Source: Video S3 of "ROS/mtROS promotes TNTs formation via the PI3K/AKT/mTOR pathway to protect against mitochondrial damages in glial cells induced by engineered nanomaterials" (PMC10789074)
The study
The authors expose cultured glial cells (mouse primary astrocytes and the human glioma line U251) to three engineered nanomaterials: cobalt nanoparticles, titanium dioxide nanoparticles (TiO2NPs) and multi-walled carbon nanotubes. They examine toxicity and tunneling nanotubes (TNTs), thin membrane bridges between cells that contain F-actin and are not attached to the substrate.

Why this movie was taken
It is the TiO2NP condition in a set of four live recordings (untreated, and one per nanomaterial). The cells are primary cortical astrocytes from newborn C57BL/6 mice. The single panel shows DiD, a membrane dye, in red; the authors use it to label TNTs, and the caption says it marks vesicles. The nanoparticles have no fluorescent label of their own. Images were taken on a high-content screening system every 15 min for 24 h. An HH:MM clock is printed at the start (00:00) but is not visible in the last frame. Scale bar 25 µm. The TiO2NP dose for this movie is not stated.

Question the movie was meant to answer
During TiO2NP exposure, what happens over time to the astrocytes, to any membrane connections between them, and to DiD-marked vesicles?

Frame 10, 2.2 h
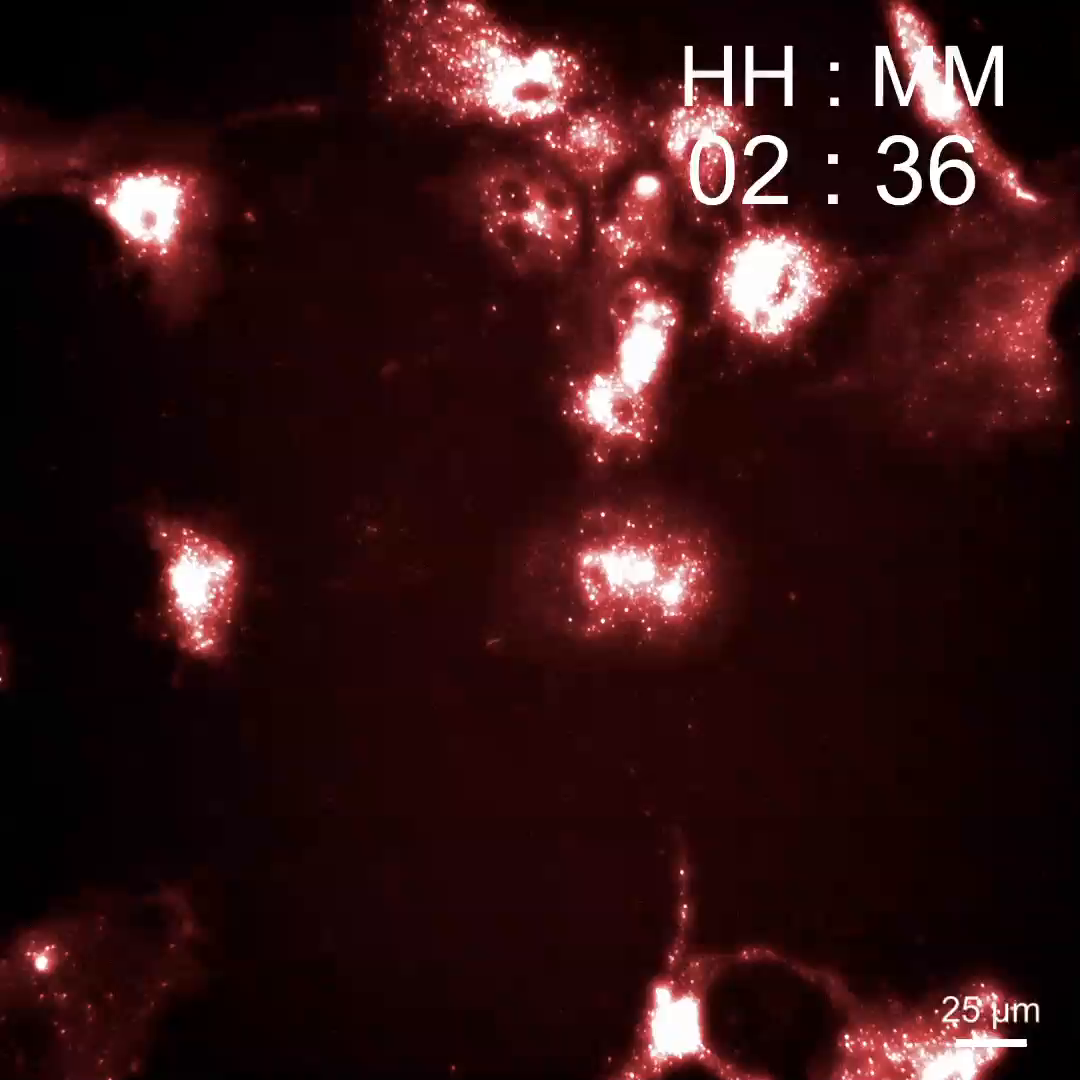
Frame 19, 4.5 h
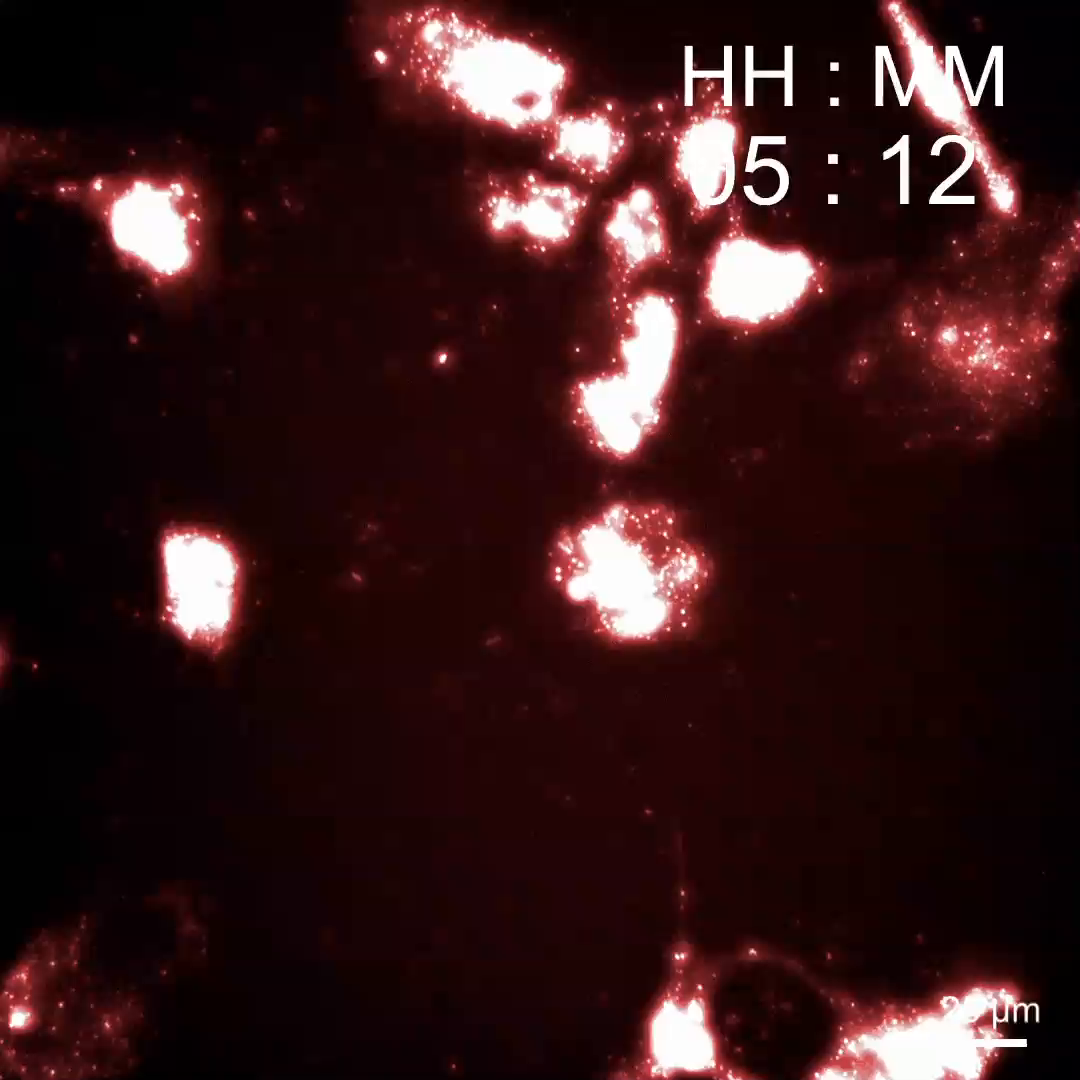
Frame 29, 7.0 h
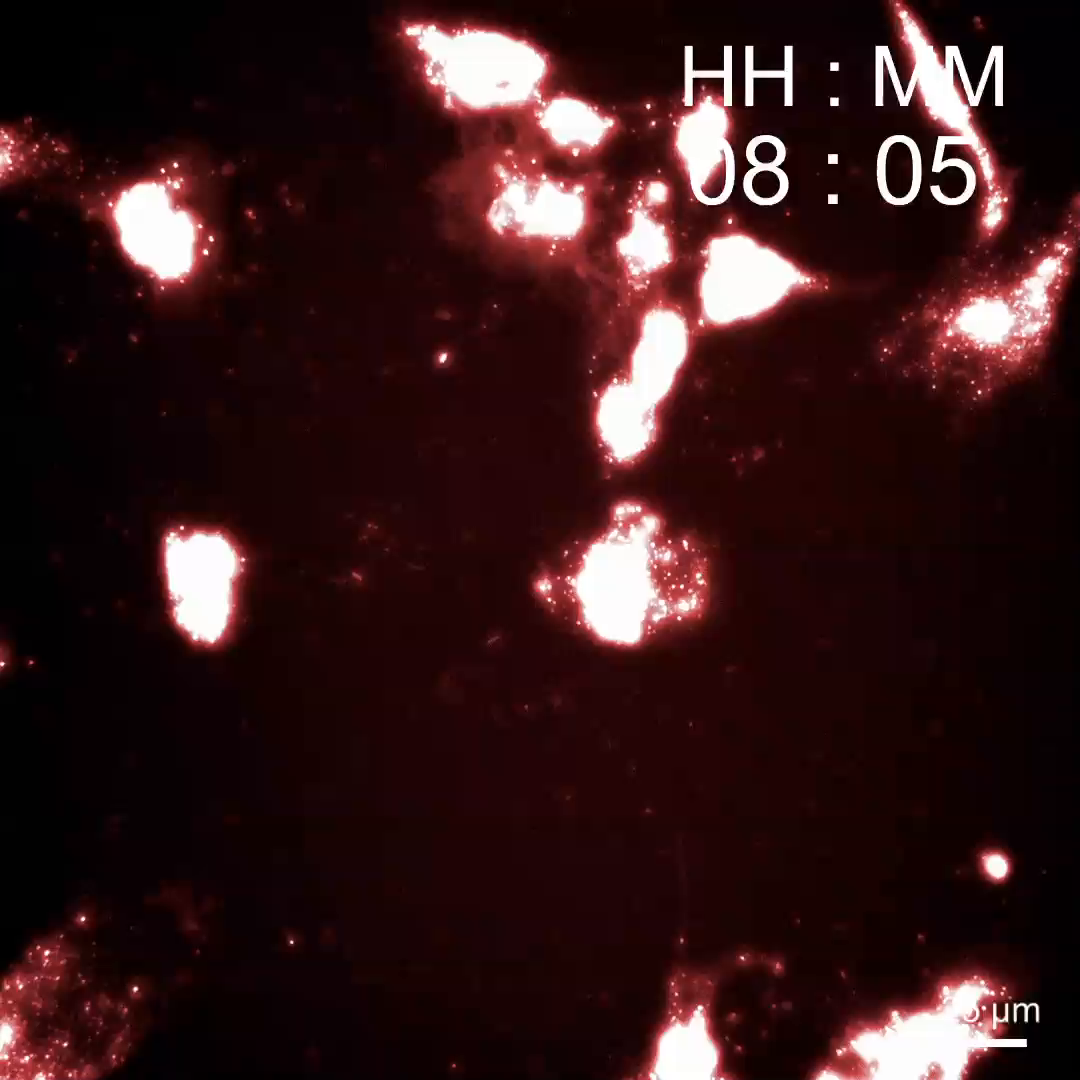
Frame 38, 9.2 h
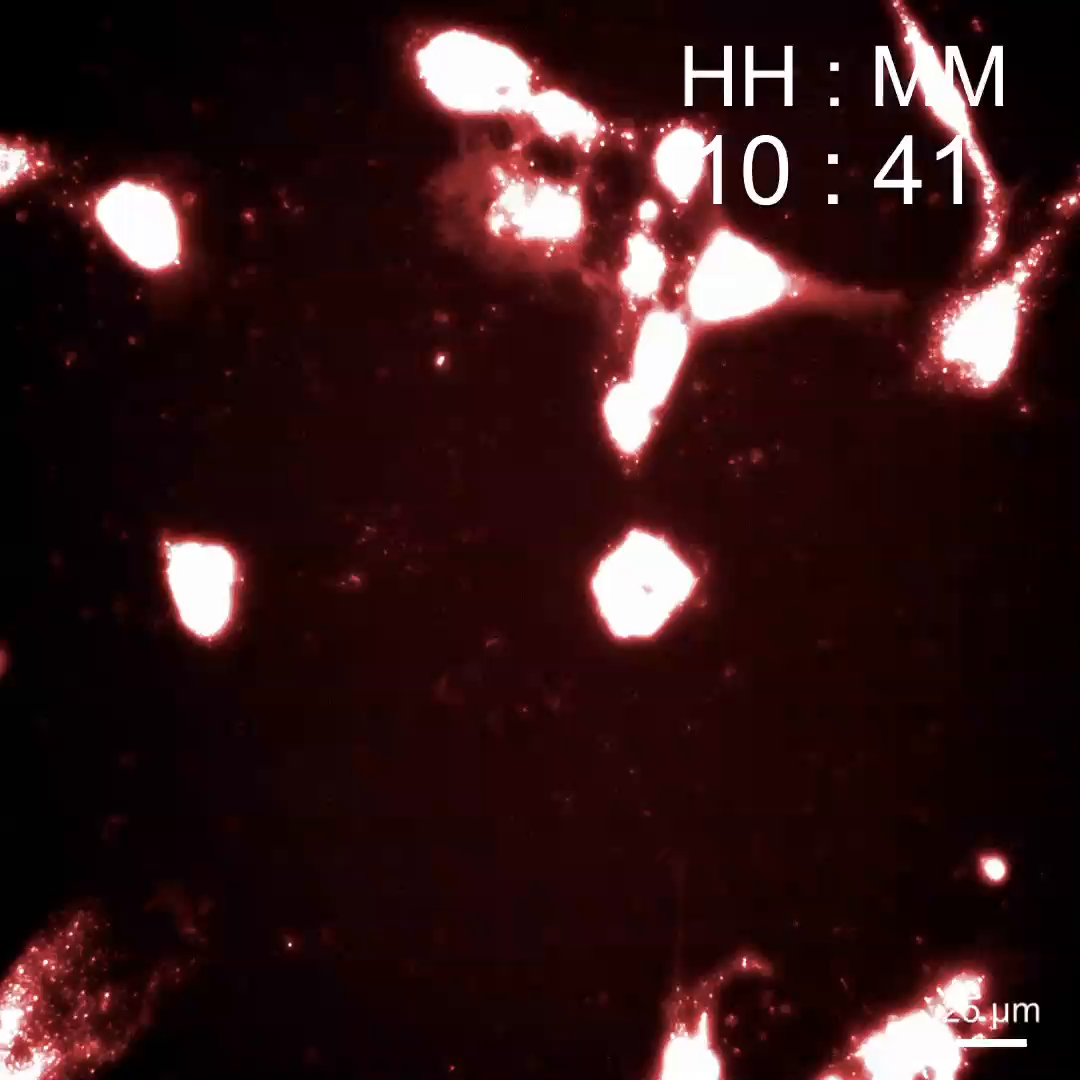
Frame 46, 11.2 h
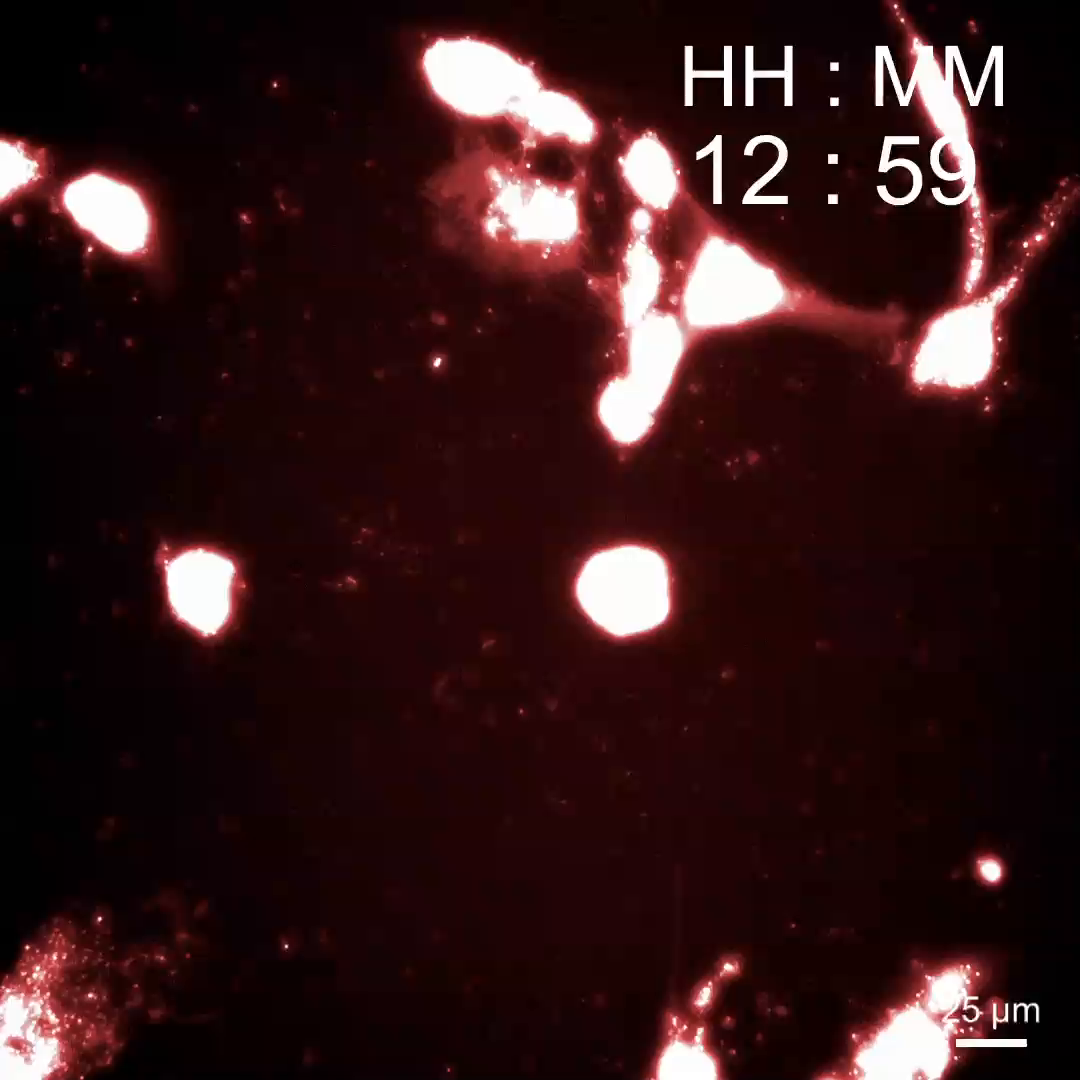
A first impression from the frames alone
DiD-bearing specks accumulate between cells in this recording. Specks become visibly more numerous on bare substrate as the movie proceeds. The summary gives about 3 to 17 per 10,000 µm² here against below about 5 in the companion recordings, with about half coinciding with MitoTracker specks. Dye-binding particle aggregates, settling debris or cell-released vesicles could all contribute. If these are particles, some puncta counted as vesicles in cells might also be dye-bearing particles, which affects how DiD is read as a vesicle marker.

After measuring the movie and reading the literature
Specks between cells slowly gain both dyes
In the one titanium dioxide field filmed, most specks that carry both the membrane and the mitochondrial dye brighten gradually in place on the bare dish, probably because settled particle clumps collect dye, so there a bright dot alone does not prove a vesicle or a mitochondrion.

What could not be tested comes first: there is no particle-plus-dye well without cells, no reflectance image of this field, no vesicle marker and only one TiO2 field. So what the specks are, and why they brighten, is inferred.

The first reader's observation holds. DiD specks on bare substrate rise from about 3-4 to 16 per 10,000 um2, against 0.6-1.7 in the untreated field, where planted bright spots were recovered. The CoNP and MWCNT fields also rise, to 6-8, so the contrast with them is only about 2.5-fold.

'Accumulate' needs refining. The MitoTracker movie of the same field shows specks at many of the same places: half of 232 DiD specks coincide with one, against 2% by chance. Of 142 both-dye specks never covered by a cell, about 122 brighten in DiD without an abrupt jump, and the two dyes rise together. Eighteen isolated specks already visible in MitoTracker at 1.5-3 h gain about 47-fold in DiD. Focus changed during the movie, so I measured light in a wide aperture; 21 early DiD-only specks stayed flat, which argues against a display ramp, although their saturation was not tested. For the 18, dye gain by an object already present is the direct reading; for the rest, arrival plus growth remains possible.

Two other kinds limit the claim: 118 MitoTracker-only specks gain little DiD, and 60 DiD-only specks are often abrupt, clustered and denser near cells. I infer that the last are debris, shed membrane or vesicles.

Best explanation for the both-dye kind (0.65): settled TiO2 agglomerates that load with dye. The paper's data fit: 36-nm particles measure 687 nm in medium, and bright-field images of U251 show clumps.

The DiD-positive share of 274 MitoTracker-bearing specks falls from 80% to 25% with distance from cells, while MitoTracker brightness does not. A shift null gives p 0.0045 with final cell positions, 0.029 with early ones; the test is post hoc. I give 0.25 to membrane or vesicle capture by particles.

The warning is limited. DiD dots inside cells rise steeply untreated as well, so most early ones are probably ordinary internalised dye. But in this TiO2 field a dot carrying either dye, or both, is not by itself evidence of a vesicle or mitochondrion. The paper's autofluorescence test does not cover these dyes; its Fig. 3A,B show the specks uncommented.

The nearest opened papers report MitoTracker leakage from astrocytes, nanoparticle-assay interference and lipophilic-dye artefacts. This is a new case of a known kind.

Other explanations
Probabilities are for the both-dye kind and add to 1 with the 0.65 above.
(1) Settling of already fluorescent particles or debris, 0.10. For: 14% of both-dye specks jump in DiD; only 18 isolated specks were shown to be visible early. Against: gradual correlated rise; those 18 gain about 47-fold in DiD. Fine particles adding to a clump cannot be separated from dye gain.
(2) Focus or display change, 0.03. For: shared dip at f40-50, sharper specks late. Against: aperture sums rise monotonically while 21 early DiD-only specks stay flat, though their saturation is untested and no such control exists in Mito.
(3) Scatter or autofluorescence of TiO2 without bound dye, 0.05. For: high-index particles scatter. Against: Mito background flat while specks more than double; DiD lags Mito. The paper's autofluorescence test covers only DCFH-DA and MitoSOX.
(4) Cell-released vesicles, mitochondria or debris, 0.10. For: TiO2-stressed cells could shed more; DiD share is higher near cells. Against: Mito brightness of Mito-positive specks does not vary with distance (rho -0.03) and Mito-only density rises with distance (5.4 to 20.5).
(5) Field-specific debris unrelated to TiO2, 0.07. Cannot be excluded with one field.

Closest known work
Nearest opened: PMC13030966: MitoTracker leaves astrocytes and labels neurons without mitochondrial transfer. Same: astrocytes, this class of dye, dye ending up elsewhere. Differs: no particles, no DiD.
PMC3949728 (opened): TiO2 among nanoparticles interfering with toxicity assays; nanoparticles bind dyes. Differs: bulk assays, no live imaging.
PMC5699187 (opened): lipophilic dyes, DiD included, mark and transfer with non-vesicle contaminants. Differs: proteins and lipoproteins, not particles.
Abstracts only: PMC12087298 (non-specific PKH26 particles), PMC10917768 (limits of mitochondrial dye as transfer surrogate), PMC8389913 (simulated lipids near TiO2), PMC8175758 (TiO2 as bacterial membrane stripper).
Left as new, if the particle reading holds: a time-resolved view in one field of immobile specks gaining MitoTracker and then DiD beside living astrocytes. Not found in the ten searches made.

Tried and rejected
Abrupt arrival as general mode for both-dye specks: about 122 of 142 show no abrupt DiD jump. Focus or display ramp: disfavoured by aperture sums and 21 flat DiD-only specks. Detector blind in untreated movie: rejected by injection. Chance overlap: rejected by shifted null. Scatter of MitoTracker in medium: disfavoured by flat background. Threshold-10 counts: not used because negative peaks rise too. Sweeping of specks by moving cells: Mito-only density is lower where cells passed (3.9 vs 14.8 per 10,000 um2), both-dye 12.7 vs 17.7, DiD-only 11.7 vs 8.9; confounded with DiD gain and mask, not claimed. In-cell puncta mostly particles: not supported early.

